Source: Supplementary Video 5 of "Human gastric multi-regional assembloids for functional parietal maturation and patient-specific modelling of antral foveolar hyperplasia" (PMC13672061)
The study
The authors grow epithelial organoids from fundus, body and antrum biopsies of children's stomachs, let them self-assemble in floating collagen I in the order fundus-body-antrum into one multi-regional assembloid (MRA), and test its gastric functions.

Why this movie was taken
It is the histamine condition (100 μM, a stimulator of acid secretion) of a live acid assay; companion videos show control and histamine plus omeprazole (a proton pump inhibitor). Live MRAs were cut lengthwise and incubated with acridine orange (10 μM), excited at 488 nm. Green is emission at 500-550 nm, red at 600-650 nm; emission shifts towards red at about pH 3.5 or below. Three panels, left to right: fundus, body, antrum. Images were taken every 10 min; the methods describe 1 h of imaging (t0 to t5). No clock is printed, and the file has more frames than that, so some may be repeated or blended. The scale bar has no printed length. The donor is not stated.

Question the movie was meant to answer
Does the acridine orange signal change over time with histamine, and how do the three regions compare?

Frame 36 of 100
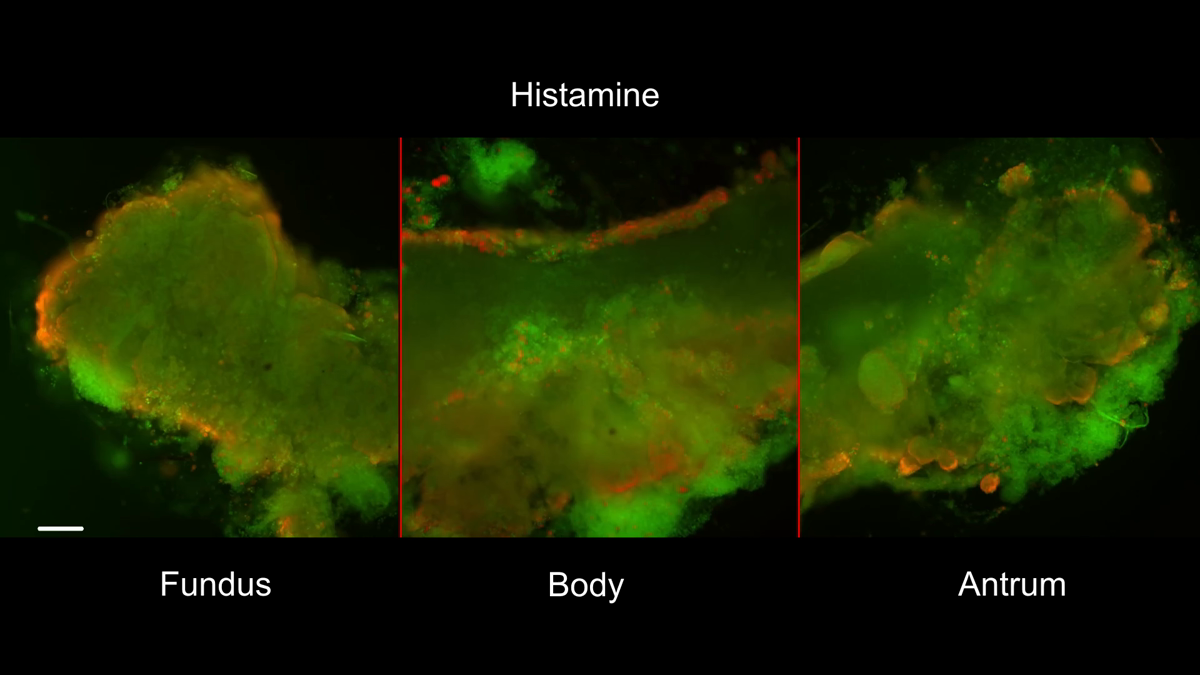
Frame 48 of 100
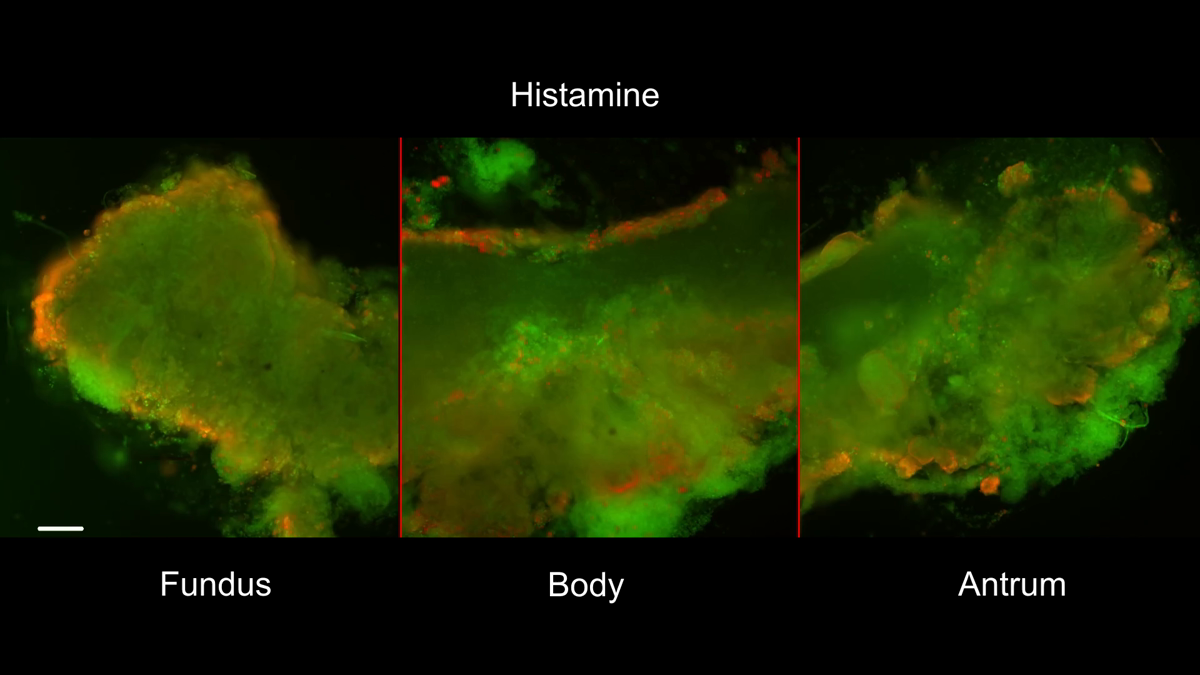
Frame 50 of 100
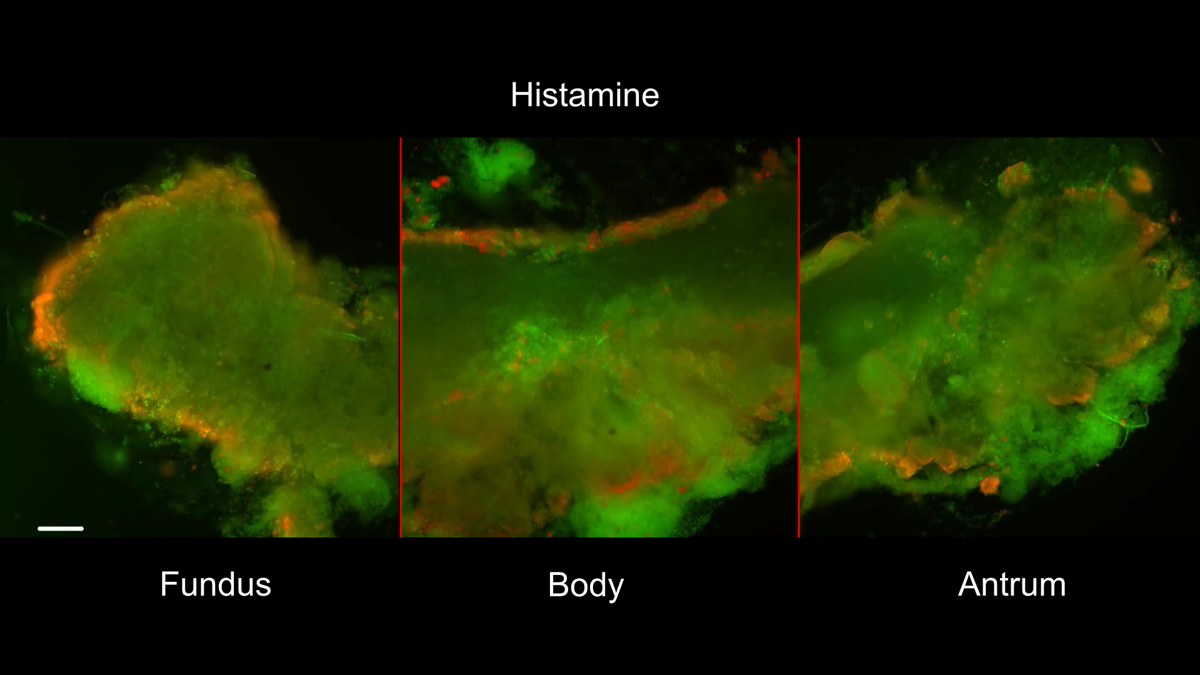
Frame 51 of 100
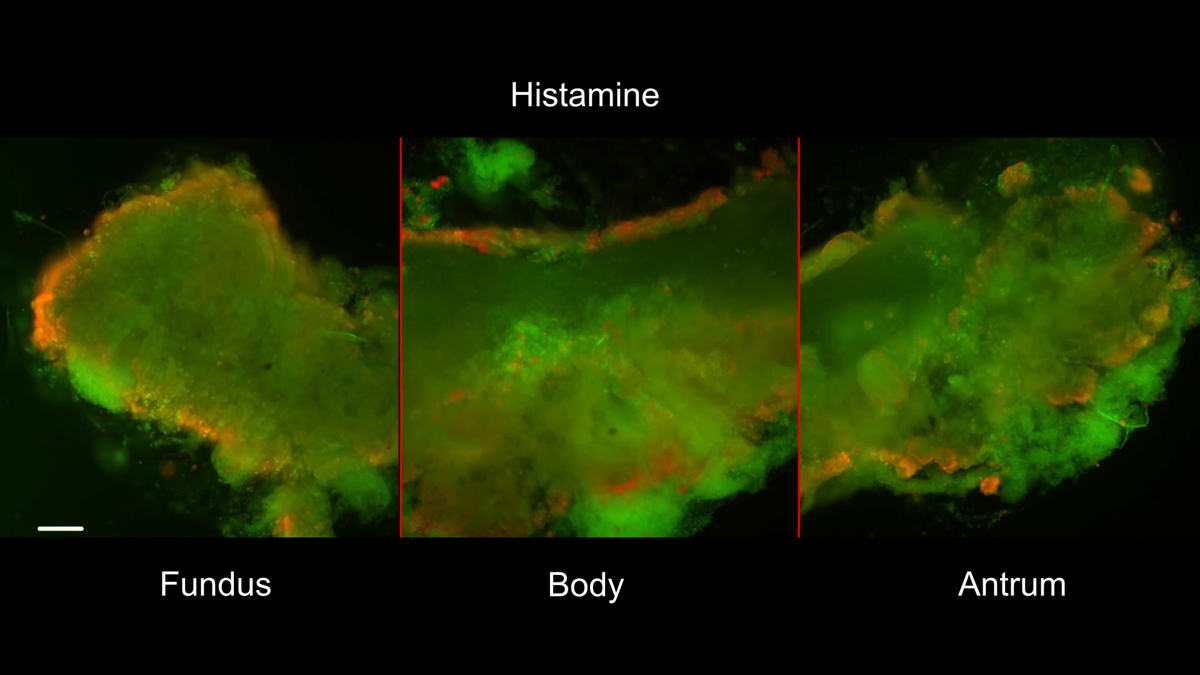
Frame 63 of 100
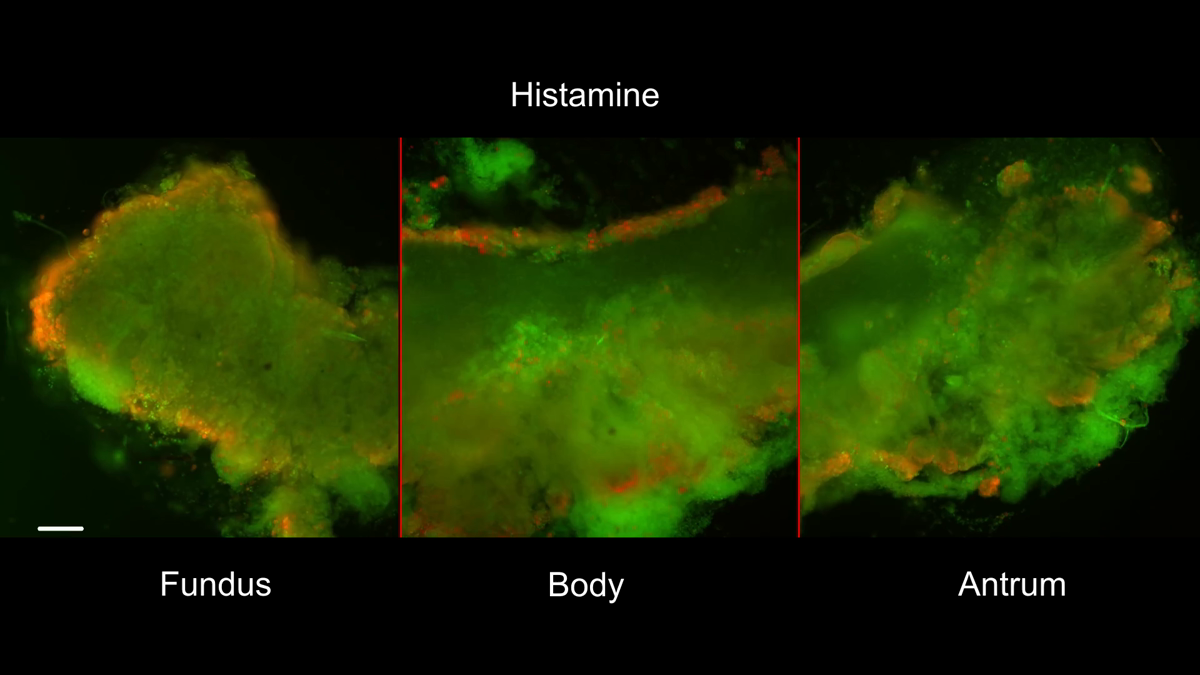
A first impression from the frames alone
Short-wavelength emission rises at an accelerating pace in body and antrum while the fundic interior hardly changes. Seen: deep body tissue nearly doubles and the antral interior rises by over half in short-wavelength emission. The gain grows from image to image, and the fundic interior stays almost flat over the same span. Long-wavelength signal in the deep body slips slightly. Known: acridine orange under blue light can break down lysosomal proton gradients and release dye to cytoplasm and nucleic acid. Inference: body and antral tissue may be crossing a damage or leakage threshold that the fundus resists, or dye may penetrate the regions differently. The fundus argues against a simple common cause such as a uniform dye or medium change, if acquisition settings matched. A late fall in the ratio would then report cell injury and not less acid secretion.

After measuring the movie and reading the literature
Late green glow in body and antrum
In one film of a stomach assembloid given histamine and an acid-sensing dye, green light climbs ever faster in nearly all of the body and about two thirds of the antrum but rarely in the fundus, while red light changes little, so the late fall in the red-to-green ratio comes from rising green, whose cause was not tested.

The tests that would settle the cause could not be run: there is no dark-kept sample, no lysosomal or viability marker, no raw channel and no control of equal length. What follows separates what is seen from what is inferred, in one movie of one sample series.

Acridine orange glows red when stacked in acidic compartments and green when free or on nucleic acid. A falling red-to-green ratio can mean less acid, or simply more green. Late in this movie it is more green. After the early jumps, green rises at least 1.3-fold in 125 of 127 body tiles, 78 of 116 antral tiles and 7 of 93 fundic tiles, with acceleration in 125, 104 and 17. Deep body about doubles while its red stays level or slips. The body ratio drops from 0.79 to 0.44; the fundic ratio stays near 0.75.

Two results narrow the claim. Measured from the very first image the order reverses, with fundus rising most (1.70 against 1.32 and 1.20), because of an abrupt unexplained change at frame 4. And the clean pattern of green up with red flat holds in 111 of 127 body tiles but only 40 of 116 antral tiles.

Simple artefacts fit poorly: background is flat, green does not saturate and a detached clump dims. Per-panel settings cannot be excluded. Dye soaking inward is disfavoured in the body, where half-rise is simultaneous from surface to depth and the curve speeds up. Release of dye from acidic stores fits best. That optical signature is published, including with 488 nm light alone and with blue light in bladder cells, though there within seconds to minutes. Light, cutting, hypoxia and secretory run-down are all open as causes, and a damage threshold resisted by the fundus is untested.

Neither of the two companion movies shows the rise, but they stop too early: over five images the histamine panels have gained only 1.07-1.12-fold. If images are 10 min apart, this movie runs about two hours, past the one hour in the Methods, so most of the rise would lie outside the published quantification. The paper's conclusion is therefore not overturned. The text I read does not mention the rise; the figure images could not be opened.

What remains new is small: a regional, accelerating pattern in a gastric assembloid of an otherwise known dye behaviour. It cautions against reading this movie's end as reduced secretion.

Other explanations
1. Physiological release without photodamage (histamine run-down, hypoxia or death of cut tissue): about 20%. Same optical change expected; no late control. Against run-down of acid secretion: antrum rises too.
2. Inward dye penetration: about 15%. For: fold rise grows with distance from the body edge, 1.4 to 1.9. Against: half-rise is synchronous with depth and the curve speeds up.
3. Acquisition or display change per panel or channel: about 13%. For: 8-bit composites, unexplained jumps at frames 4 and 11, contrast optimised on export for at least some images. Against: smooth growth over ten images, flat background, dimming clump, no clipping.
4. Focus or thickness: about 5%. For: diffuse added light, slight shape change. Against: red should rise too.
5. Microbial growth: under 2%. Convex curve, but background medium flat.

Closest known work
PMC10459729 (passages opened), nearest: real-time acridine orange leakage, green increase more detectable than red decrease, 488 nm photo-oxidation shown in fibroblasts over 40-120 s. Same: optical signature. Differs: single cells, known trigger, no gastric tissue, no regional contrast.
PMC5658329 (passages opened): red falls and green rises within seconds under blue light in bladder cancer cells; a non-cancer urothelial line kept viability. Same: optical change, cell-type dependence. Differs: cell lines, time scale.
PMC11567556 (opened, keyword passages only): phototoxicity in intestinal organoids; no acridine passage returned.
PMC8616321 (not opened; search abstract): acridine orange phototoxicity and a derivative.
PMC13672061 (passages opened): source, ratio only.
Left as new: only the regional pattern and accelerating course in one gastric assembloid movie.

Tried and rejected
Global gain or offset: disfavoured by flat background and dimming clump. Saturation: none in green. Diffusion front: disfavoured in the body. Bleed-through: body red does not follow green (r 0.18, mean green +56, red -1.5); antrum r 0.57, so not excluded there. Last image dominating: rate remains 0.19-0.24 without it in five interior regions. A strict exponential: not established; a power law fits one body region better, and the antral debris region gives 0.44. Whole-antrum claim: rejected, 38 of 116 tiles stay below 1.3-fold. Whole-movie claim: rejected, order reverses from the first image. Tile seams show in the red difference maps and are unexplained.

